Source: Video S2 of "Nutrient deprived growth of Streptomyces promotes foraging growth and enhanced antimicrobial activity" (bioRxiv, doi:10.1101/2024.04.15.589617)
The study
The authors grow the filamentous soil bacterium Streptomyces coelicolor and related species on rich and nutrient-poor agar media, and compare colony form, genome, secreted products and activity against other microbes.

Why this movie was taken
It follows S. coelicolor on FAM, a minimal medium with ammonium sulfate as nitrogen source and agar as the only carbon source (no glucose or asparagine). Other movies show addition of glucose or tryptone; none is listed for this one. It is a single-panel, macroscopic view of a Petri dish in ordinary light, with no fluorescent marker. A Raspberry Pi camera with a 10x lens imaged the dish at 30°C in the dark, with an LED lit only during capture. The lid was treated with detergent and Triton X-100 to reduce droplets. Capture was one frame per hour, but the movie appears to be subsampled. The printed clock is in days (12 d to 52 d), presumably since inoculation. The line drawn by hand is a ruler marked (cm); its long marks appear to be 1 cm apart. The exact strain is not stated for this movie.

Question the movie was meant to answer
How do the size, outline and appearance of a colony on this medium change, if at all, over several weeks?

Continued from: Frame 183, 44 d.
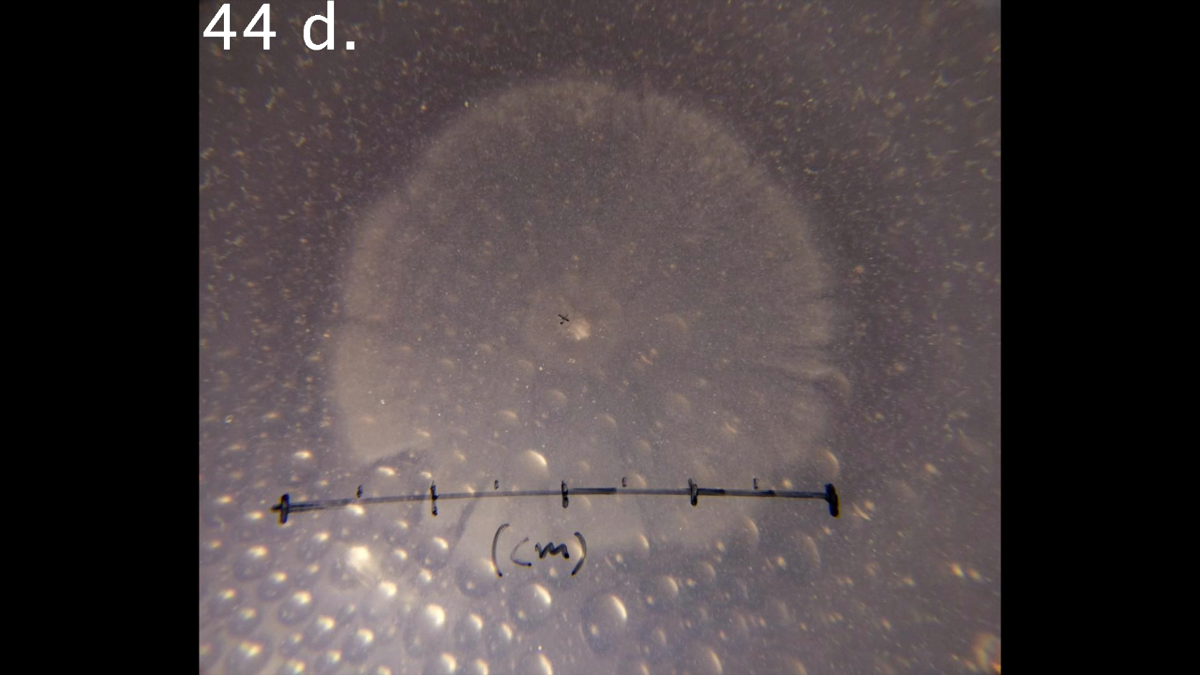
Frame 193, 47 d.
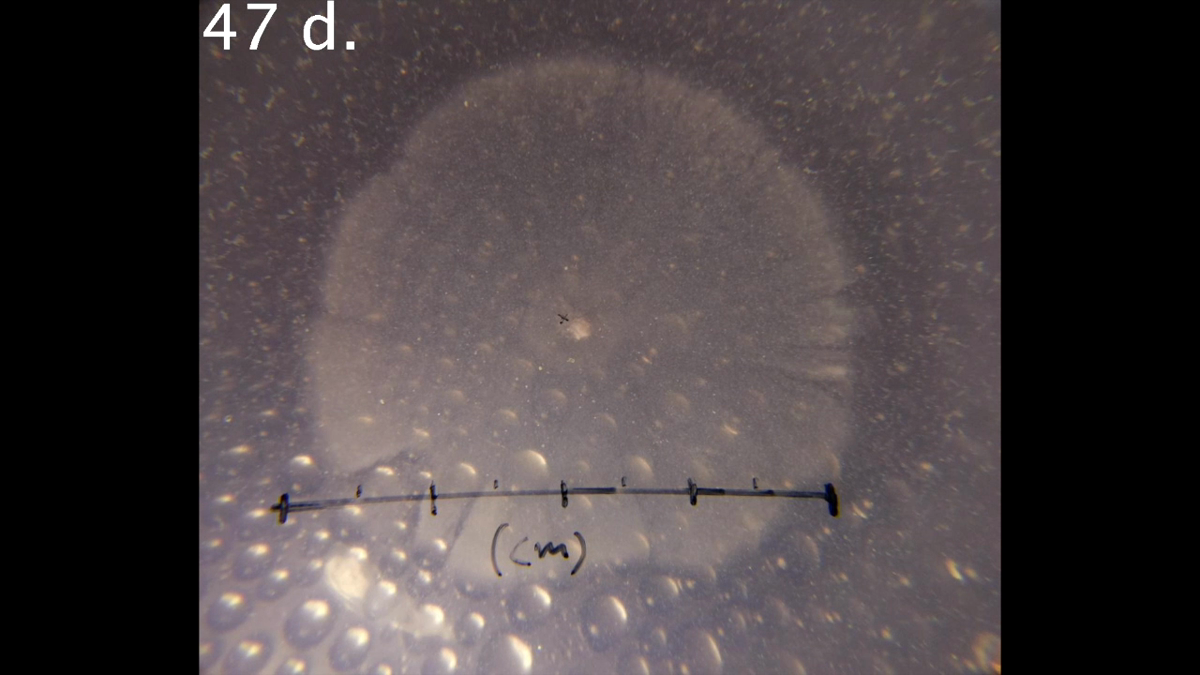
The colony keeps expanding from its rim, widening from about 3.8 to 4.1 cm in two and a half days, or 0.5 to 0.6 mm of radial advance per day, with no sign of slowing. The advance is also more even than before: both flanks, the far margin and the formerly lagging shoulder each gain about 1.3 to 1.7 mm, so no sector is stalled at present.

Beside the lobes under the ruler, a faint wedge of mycelium fills part of the dark gap, leaving narrower clefts on either side. Sparse hyphae can thus enter this gap, which argues against agar there being uniformly inhibitory or exhausted. The adjacent indentation and the shoulder's notch persist.

At the old centre the secondary spot has nearly stopped widening, at about 1.6 mm, and is slightly redder than the mycelium around it.

Outside the colony, near the ruler, a bright patch enlarges and looks woolly. It lies where a faint lamp reflection was already present on day 12, so it may be glare from a wet or deforming surface rather than a satellite colony or contaminant. The main front shows no clear response.

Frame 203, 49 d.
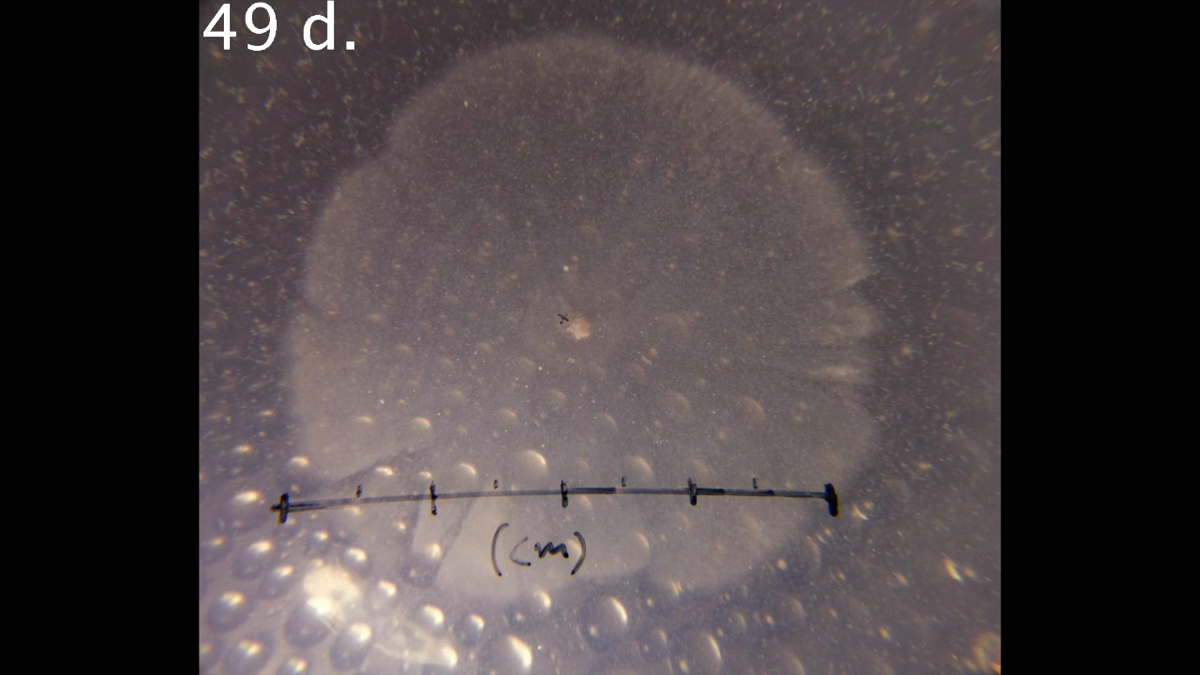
The peripheral hyphae keep the colony expanding, from about 4.1 to 4.3 cm across. That is again 0.5 to 0.6 mm of radial advance per day. The far margin and most of both flanks gain 1.2 to 1.5 mm, and one of the lobes beneath the ruler close to 2 mm. Hyphae at the front apparently still obtain usable sugar at seven weeks.

The faint wedge beside the ruler lobes has lengthened and become denser, but a narrow dark cleft still separates it from its neighbour. This supports sparse hyphae entering first and branching afterwards, with something, perhaps local sugar depletion, limiting fusion at the boundary. The shoulder's notch and those on both flanks sharpen as adjoining lobes bulge past them.

The secondary spot at the old centre keeps its width but turns more distinctly reddish, so its hyphae may be making pigment, possibly a prodiginine.

The bright patch outside keeps growing brighter and changing shape. Glare from a changing wet surface remains the simpler reading, because no colony margin can be followed.

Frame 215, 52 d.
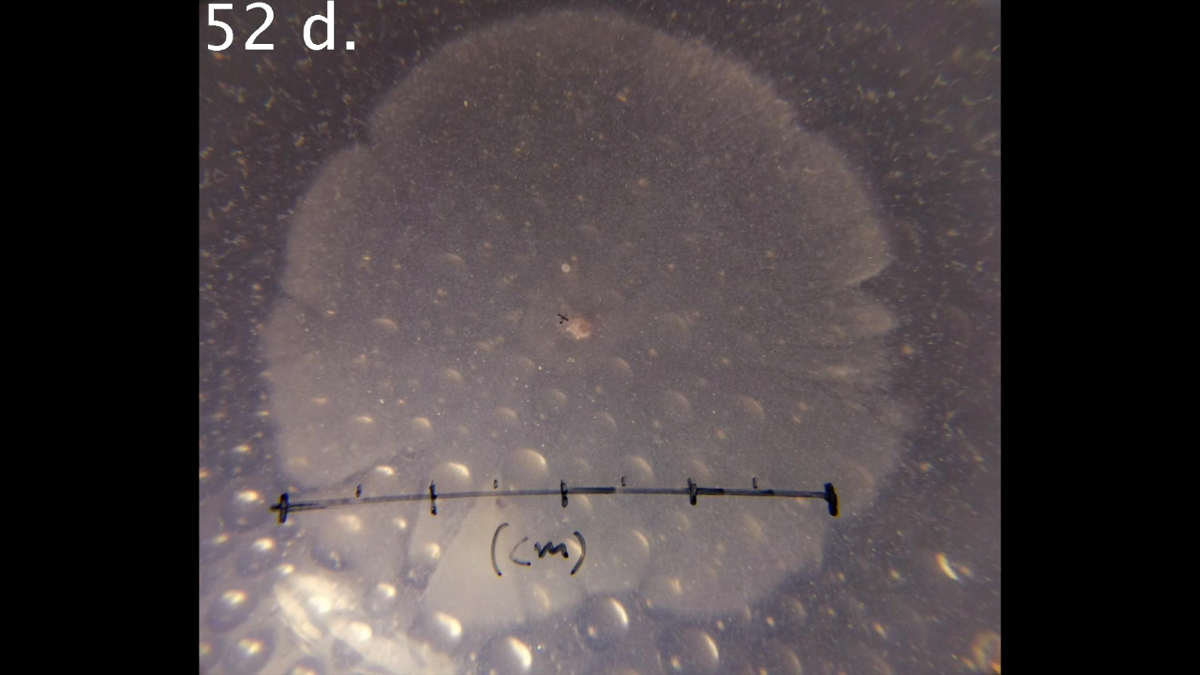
The peripheral mycelium is still expanding after more than seven weeks, with the colony widening from about 4.3 to 4.7 cm. That is 0.5 to 0.6 mm of radial advance per day, the pace of the past two weeks, so there is no sign of exhaustion at the front, and agar digestion is probably still feeding it.

Sectors continue at different speeds. The flank next to the ruler's end gains 2 to 2.5 mm and the far margin about 1.4 mm, but the small clefted lobes on that flank gain only about 1 mm. Neighbouring lobes bulge past them, deepening the notch and perhaps depleting sugar on both sides. The margin between these lobes and the far rim also becomes ragged by days 51 to 52, probably as hyphal groups start advancing separately.

Pigment is now probably visible in two small places: the spot at the old centre has a dark red core, and a purplish-red speck under 1 mm wide emerges and darkens in a lobe beneath the ruler from about day 50. Both fit local prodiginine or actinorhodin production.

The bright patch outside breaks into streaks, which favours glare over a colony.

From 12 to 52 days, the colony grew nearly sevenfold in diameter, from a compact disc to a broad, lobed mycelium, with almost all of it unpigmented.

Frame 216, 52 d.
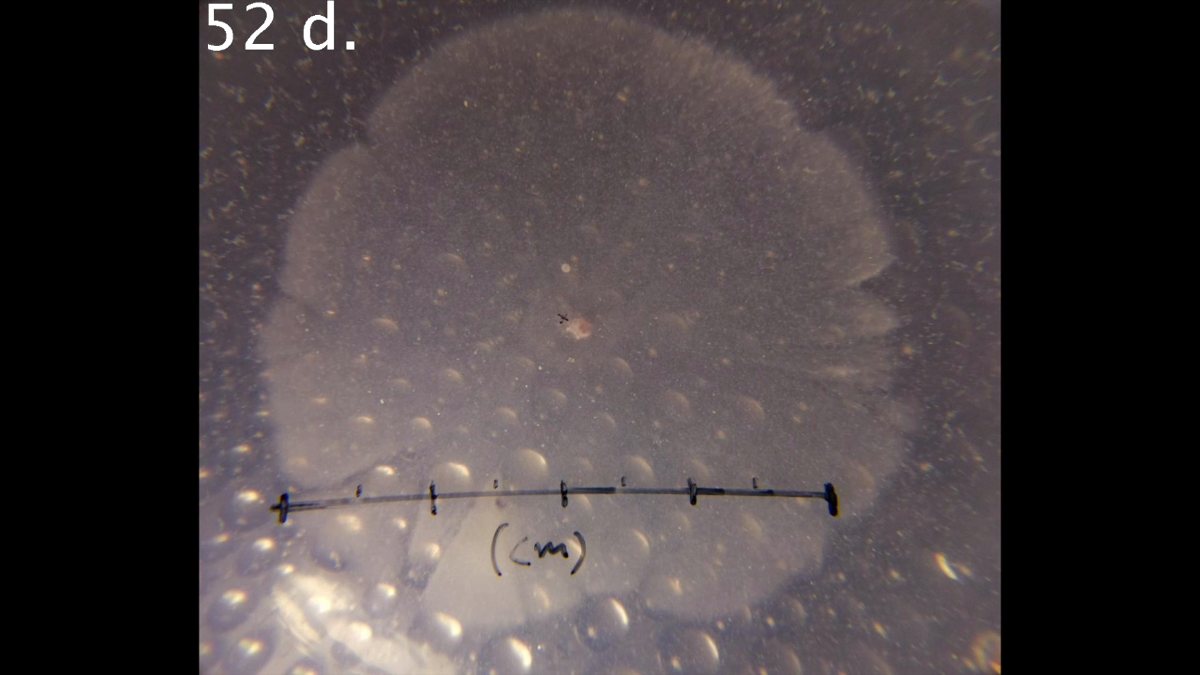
The mycelium does not visibly advance between these two views, both stamped day 52 and about six hours apart. Its lobes, notches and the clefts beside the ruler keep their positions, and the colony remains about 4.7 cm across. At the recent pace of 0.5 to 0.6 mm per day, six hours of tip growth would move the margin by only about 0.14 mm, too little to separate from its hazy edge. The stillness is therefore no evidence that growth or agar digestion has stopped. The bright patch outside also holds its shape.

The reddish spot at the old centre, 1.5 to 2 mm wide, and the purplish-red speck in the lobe beneath the ruler are likewise unchanged. Both sit in mycelium well behind the front. In S. coelicolor on rich agar, red prodiginines are made inside hyphae and accompany their programmed death, which can release nutrients for survivors [PMC7760128]. Similar local death is possible here but cannot be seen, and the pigment's identity is not shown. The broad outer mycelium shows no comparable pigmentation.

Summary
The colony is a mycelium that expands at its edge, where hyphal tips lengthen and branches fill in behind them. On this medium the carbon must come from agar, which S. coelicolor is known to digest with secreted agarases; DagA is induced by agar and repressed by glucose [PMC4848846]. The darker zone around the colony, about 1.6 cm wide at day 12, is probably agar altered by such enzymes. Its outer edge moved out with the mycelium and stayed about 6 to 7 mm ahead from day 16 to at least day 41, as expected if the altering product is released near the advancing rim.

At day 12 the colony was a dense disc about 0.7 cm across. It nearly stalled until day 16 while hazy patches appeared beyond its rim. By day 20 these had merged into a new outer ring, and growth then stayed in the outer mycelium: 1.6 cm at day 24, 3.0 cm at day 38, 4.1 cm at day 47 and 4.7 cm at day 52. Radial advance was about 0.4 mm per day from day 20 to 28, rose to about 0.5 mm, and was 0.5 to 0.6 mm per day from day 35 to the end. Sectors advanced at different times, often as a haze that later thickened, probably sparse leading hyphae followed by branching.

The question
The colony kept growing for the whole 40 days, increasing nearly sevenfold in diameter without a plateau. Its outline changed from a compact, scalloped disc (day 12) to a ringed, lobed colony (day 24), a rounder one (day 38), and finally broad lobes separated by deep notches (days 47 and 52). Its appearance changed from uniformly dense to a thin-looking interior with a paler rim. Pigment stayed minimal: a spot at the old centre turned reddish after about day 41, and a purplish-red speck appeared in one lobe from about day 50.

The movie answers clearly for size and outline, and partly for appearance, because condensation and lighting affect contrast. Hand-drawn ruler marks that are unevenly spaced in the image leave roughly 5 to 10% uncertainty in sizes and rates. It does not show whether spores form, prove that agar is the food, or, as a single colony, show how typical this is.

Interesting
1. Each band of mycelium is palest and densest when it forms the rim, then fades as the front moves on. The old central disc dimmed steadily from about day 20, losing roughly a quarter of its brightness by day 52, while the agar in the far corners kept the same brightness until the last days. I am fairly sure of the fading, despite condensation, and unsure of the cause: hyphae may lyse and be recycled, lose aerial hyphae, or be sparse over thinned agar. Live/dead staining and biomass along a radius would test it.

2. Sectors pause, then restart beyond their old edge, and some clefts persist for weeks. Local sugar depletion, inhibitors or inherited differences could explain this. I am confident of the pattern, not the cause. Replating hyphae from fast and slow sectors would test inheritance; measuring sugars or adding agarase in clefts, and comparing a dagA mutant, would test feeding.

3. A pale fleck arises in the oldest mycelium at about day 32, grows smoothly to 1.5 to 2 mm by about day 45, then reddens. Its steady growth and fixed place favour a secondary outgrowth that later makes pigment, over inoculum residue or a lid droplet. The companion movie of a foraging colony given glucose also shows dense growth at the old centre, and wide red and dark pigmentation within about a week. My confidence is moderate for growth and low for the pigment's identity. Lid-off imaging, pigment extraction and a red mutant would test it.

